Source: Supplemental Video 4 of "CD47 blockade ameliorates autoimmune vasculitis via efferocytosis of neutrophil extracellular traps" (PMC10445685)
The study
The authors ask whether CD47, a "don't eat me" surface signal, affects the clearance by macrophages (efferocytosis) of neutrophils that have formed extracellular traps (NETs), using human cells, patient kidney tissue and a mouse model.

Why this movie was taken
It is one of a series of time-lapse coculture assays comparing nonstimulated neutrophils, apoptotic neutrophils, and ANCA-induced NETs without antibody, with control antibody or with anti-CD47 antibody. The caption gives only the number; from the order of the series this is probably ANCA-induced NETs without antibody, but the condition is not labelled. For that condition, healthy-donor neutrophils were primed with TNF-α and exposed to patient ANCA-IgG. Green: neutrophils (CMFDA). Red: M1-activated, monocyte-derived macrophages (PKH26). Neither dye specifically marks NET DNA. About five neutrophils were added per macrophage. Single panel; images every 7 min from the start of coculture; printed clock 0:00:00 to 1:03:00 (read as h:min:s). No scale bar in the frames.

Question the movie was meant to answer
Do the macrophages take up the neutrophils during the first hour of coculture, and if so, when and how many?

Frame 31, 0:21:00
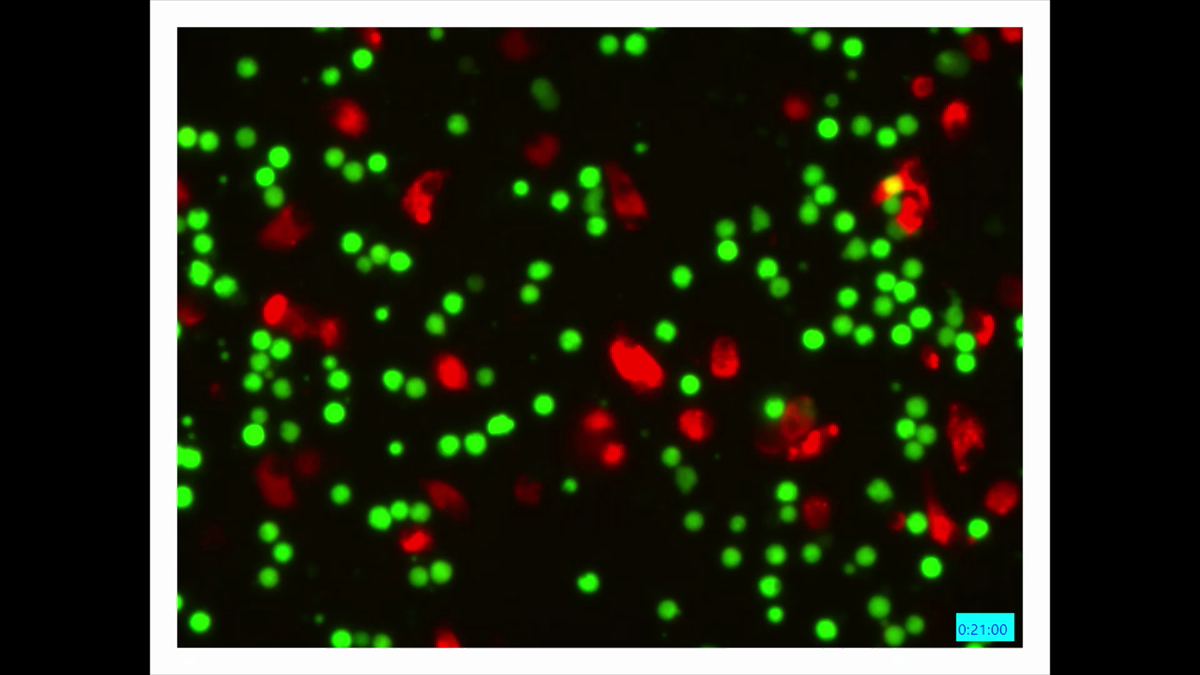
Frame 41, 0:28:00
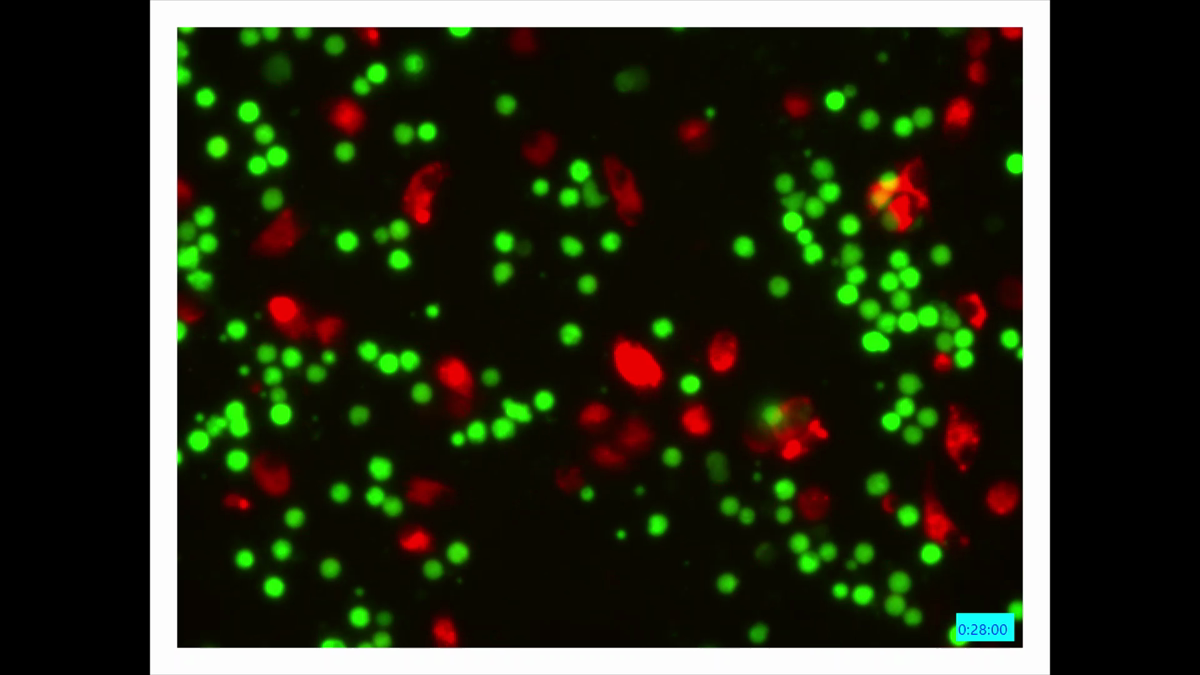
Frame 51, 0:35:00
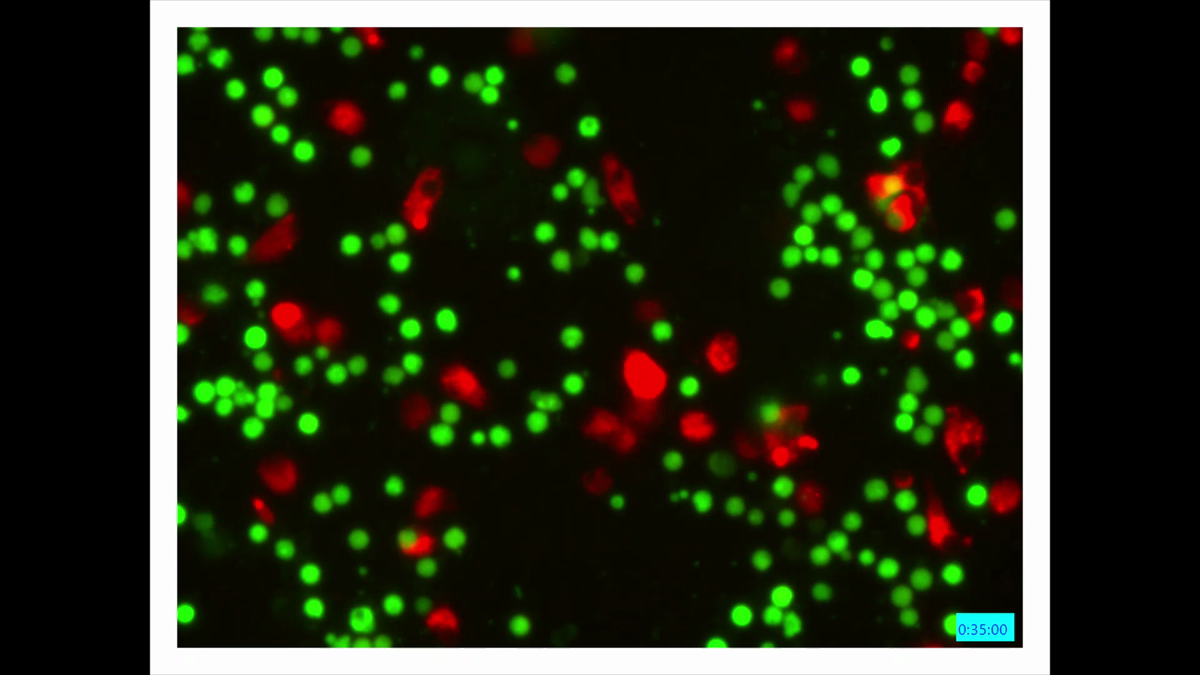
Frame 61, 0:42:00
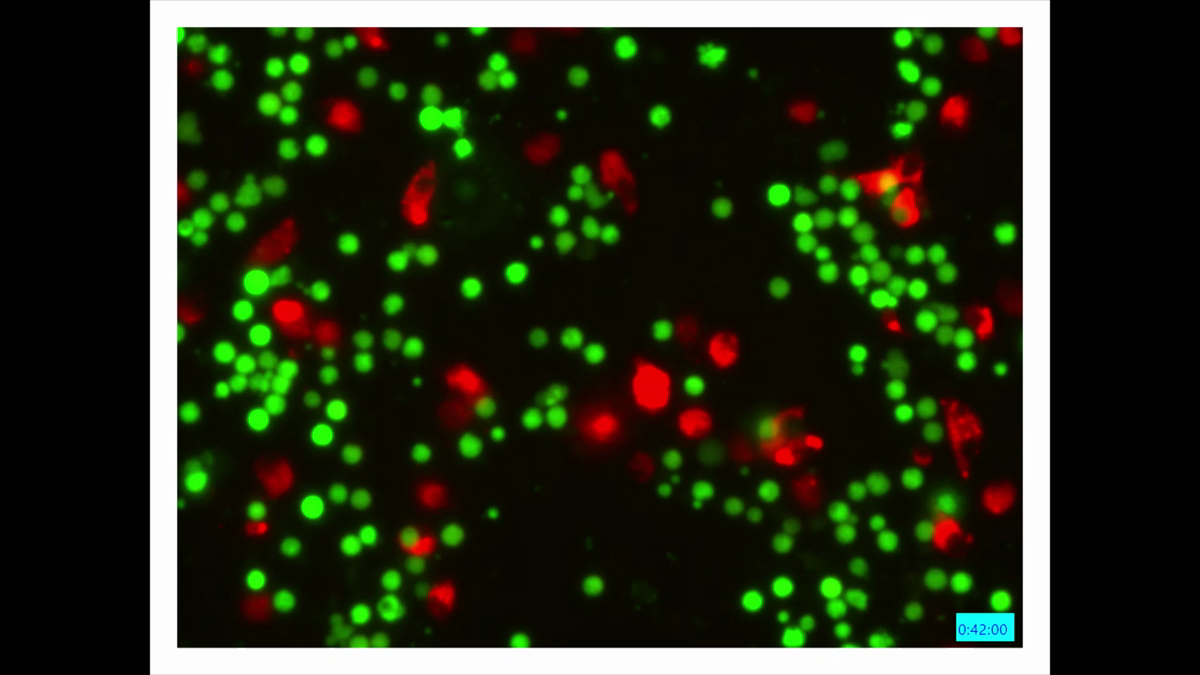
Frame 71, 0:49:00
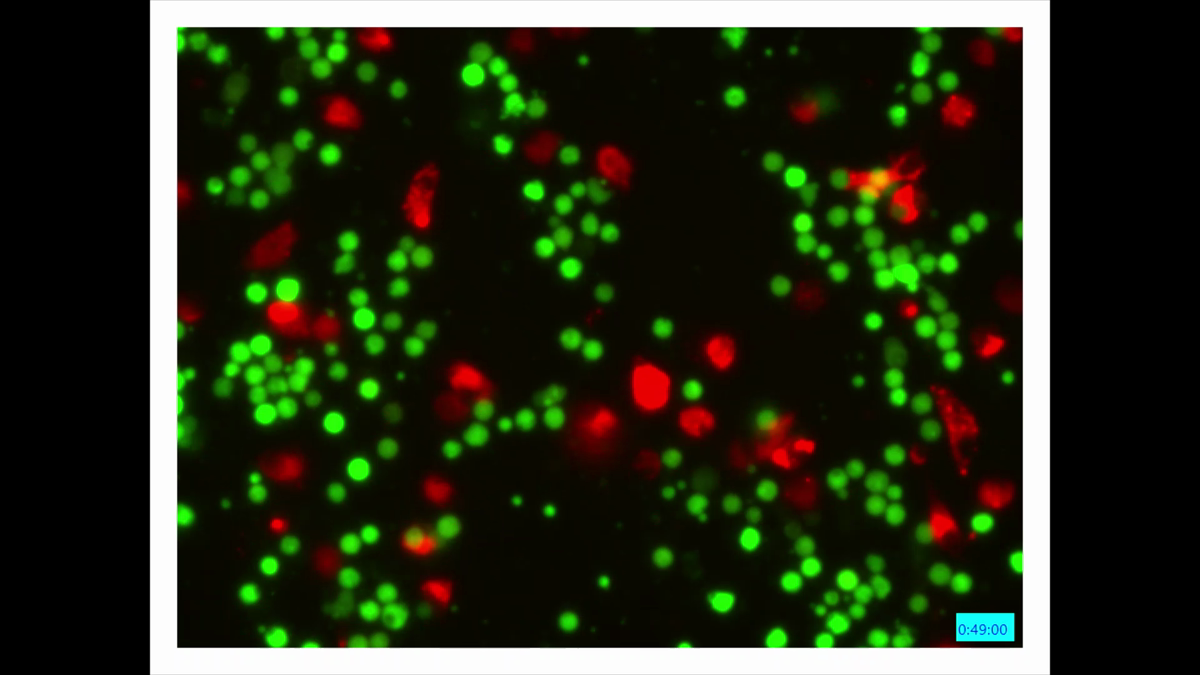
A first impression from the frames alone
Neutrophils aggregate into lasting clusters while central areas stay sparse. Seen: initially scattered neutrophils group into dense patches from 0:21, while the area between the mid-field and upper-right macrophages thins although total neutrophils rise. The left cluster lies next to macrophages that do not take its cells. Established: damaged neutrophils can initiate swarms, and NET DNA is adhesive. Inference: redistribution rather than settling alone is needed if cells leave an area while the total rises. Aggregates may also hinder uptake, since a macrophage would face a tethered mass instead of a single target; that would be a barrier separate from CD47.

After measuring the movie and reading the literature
Neutrophils gather into loose patches, leaving gaps
In this one filmed field the added neutrophils gather into loose, lasting patches and leave bare areas, but what gathers them was not tested, and the wells whose neutrophils were eaten most were about as clumped or more.

What gathers the neutrophils was not tested: there are no beads, neutrophil-only wells or blockers, and one field per condition. What can be said is that they do gather.

The movie holds ten real images seven minutes apart, with little stage drift. At 0 and 14 minutes neutrophils are spread about as chance would spread discs of their size. From 21 minutes coarse patchiness is 2.0 to 2.5 times random, and patches persist. The area between the mid-field and upper-right macrophages falls from nine cells to one to four while the total doubles. Details need correcting. Only 2 of 3 named clusters stand out, only 1 of 3 sparse boxes empties, and the upper-right patch was already dense at time zero.

Emptying while the total rises means cells left that spot, so redistribution is fair there. Only one cell was followed from gap to cluster; the rest may have joined, floated off or left. Close contacts exceed what the broad density pattern predicts, which suggests sticking. That is inference. Crawling and drifting cannot be separated at this interval.

Figure 3C identifies the other movies. Clear clustering appears in 2 of 4: apoptotic cells (contacts 2.3 times random at 63 minutes) and NETs with anti-CD47 (1.5), against 1.6 here. Apoptotic cells were already clumped at the start. Resting neutrophils and NETs with control antibody show almost no contact excess (1.1), but both are mildly patchy at coarse scale, so flow or settling may contribute everywhere. Two of the three ANCA wells cluster and one does not, despite equal NET signal in the paper (Fig S2D). NET DNA is therefore not shown to matter, and it is not stained here.

The idea that clumps shield neutrophils is not supported, nor excluded. The two conditions eaten most in Figure 3D are as clumped or more. Within this movie macrophages in dense surroundings overlap green more often (about 14 of 73 against 4 of 80), but a clear difference appears in 2 of 5 movies and chance overlap contributes. On the other side, NETs with control antibody clump less than NETs and are nominally eaten slightly more. Uptake per contact was not measured.

In the passages read the paper does not mention clustering, although its stills show it. Neutrophil self-aggregation and swarming are well known. The finding is real in this field, ordinary in kind, and mainly a caution that target supply per macrophage is uneven.

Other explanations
1. Passive flow, convection or meniscus gathering loose cells, without adhesion: about 0.25. For: nonstimulated and control-antibody wells are also patchy at 63 min (quadrat ratio 1.7 and 1.5, z 3.9 and 2.9) and have extra pairs at 26-45 px (1.2x, z 2.6 and 3.1). Against: contact excess beyond the broad pattern in NET, apoptotic and anti-CD47 but not those two. Flow direction could not be measured: window displacements rest on 25-33% matches and are mostly noise. No bead well exists.
2. Active swarming (LTB4-type): about 0.15. For: 1 cell reached up to about 5 um/min (inferred scale); irregular outlines rise from 9% of 315 to 23% of 260 objects, though touching cells also raise this. Against: most are round (median aspect 1.05, then 1.10), and apoptotic cells cluster most.
3. Macrophages gathering neutrophils: about 0.05. Against: density against distance to macrophage shows no steady gradient. For: at 63 min in this movie density beyond 120 px is only 0.29 of expectation; it was 1.28 at 49 min.
4. NET DNA tethering as main cause: about 0.05. Against: control-antibody well despite equal SYTOX signal (Suppl. Fig S2D); apoptotic cells. DNA is not stained here, so a contribution is untested.
5. Drift, focus, bleaching artefact: under 0.03. Small stage shift, threshold scaled to brightness, gaps look empty by eye.
(The likelihoods include the best explanation at about 0.5.)

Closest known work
Nearest opened: PMC4965216 (passages), human neutrophil homotypic aggregation triggered by anti-CD13. Same: neutrophils self-associate. Different: trigger, no ANCA, no macrophages.
PMC10777075 (passages): swarming-on-a-chip, crowding into stable clusters with LTB4 signalling; differs in having shown active swarming.
PMC7372224 (passages): LTB4 swarming at zebrafish wounds; in vivo.
PMC6043642 (passages): review, NETs aggregate at high density; no DNA is visible here.
PMC10980821 (passages): NETosis rises with neutrophil density and spreads within clusters; the opposite direction of cause.
PMC5293257 (not opened, abstract opening only): integrin adhesion to NETs.
Left as new: only that such patches form in this ANCA efferocytosis assay and make target supply uneven. None of the searches found clustering measured against efferocytosis.

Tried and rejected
Tracking: only 8-28% of cells match at zero shift between images in the main movie, against about 4-6% by chance. Window displacements: noisy, and not settled at the last step of this movie (32 px after 6 px), so no claim on flow is made. Attraction to macrophages: no steady gradient. Uptake against crowding by yellow overlap: dense v sparse about 23/64 v 9/69 apoptotic, 14/73 v 4/80 NETs, 11/59 v 10/67 anti-CD47, 5/61 v 5/79 control antibody, 2/58 v 0/61 nonstimulated; a clear difference in 2 of 5 movies only; objects repeat across images and chance overlap grows with density. Ranking by condition is insecure: one field each, 60 to 310 cells.

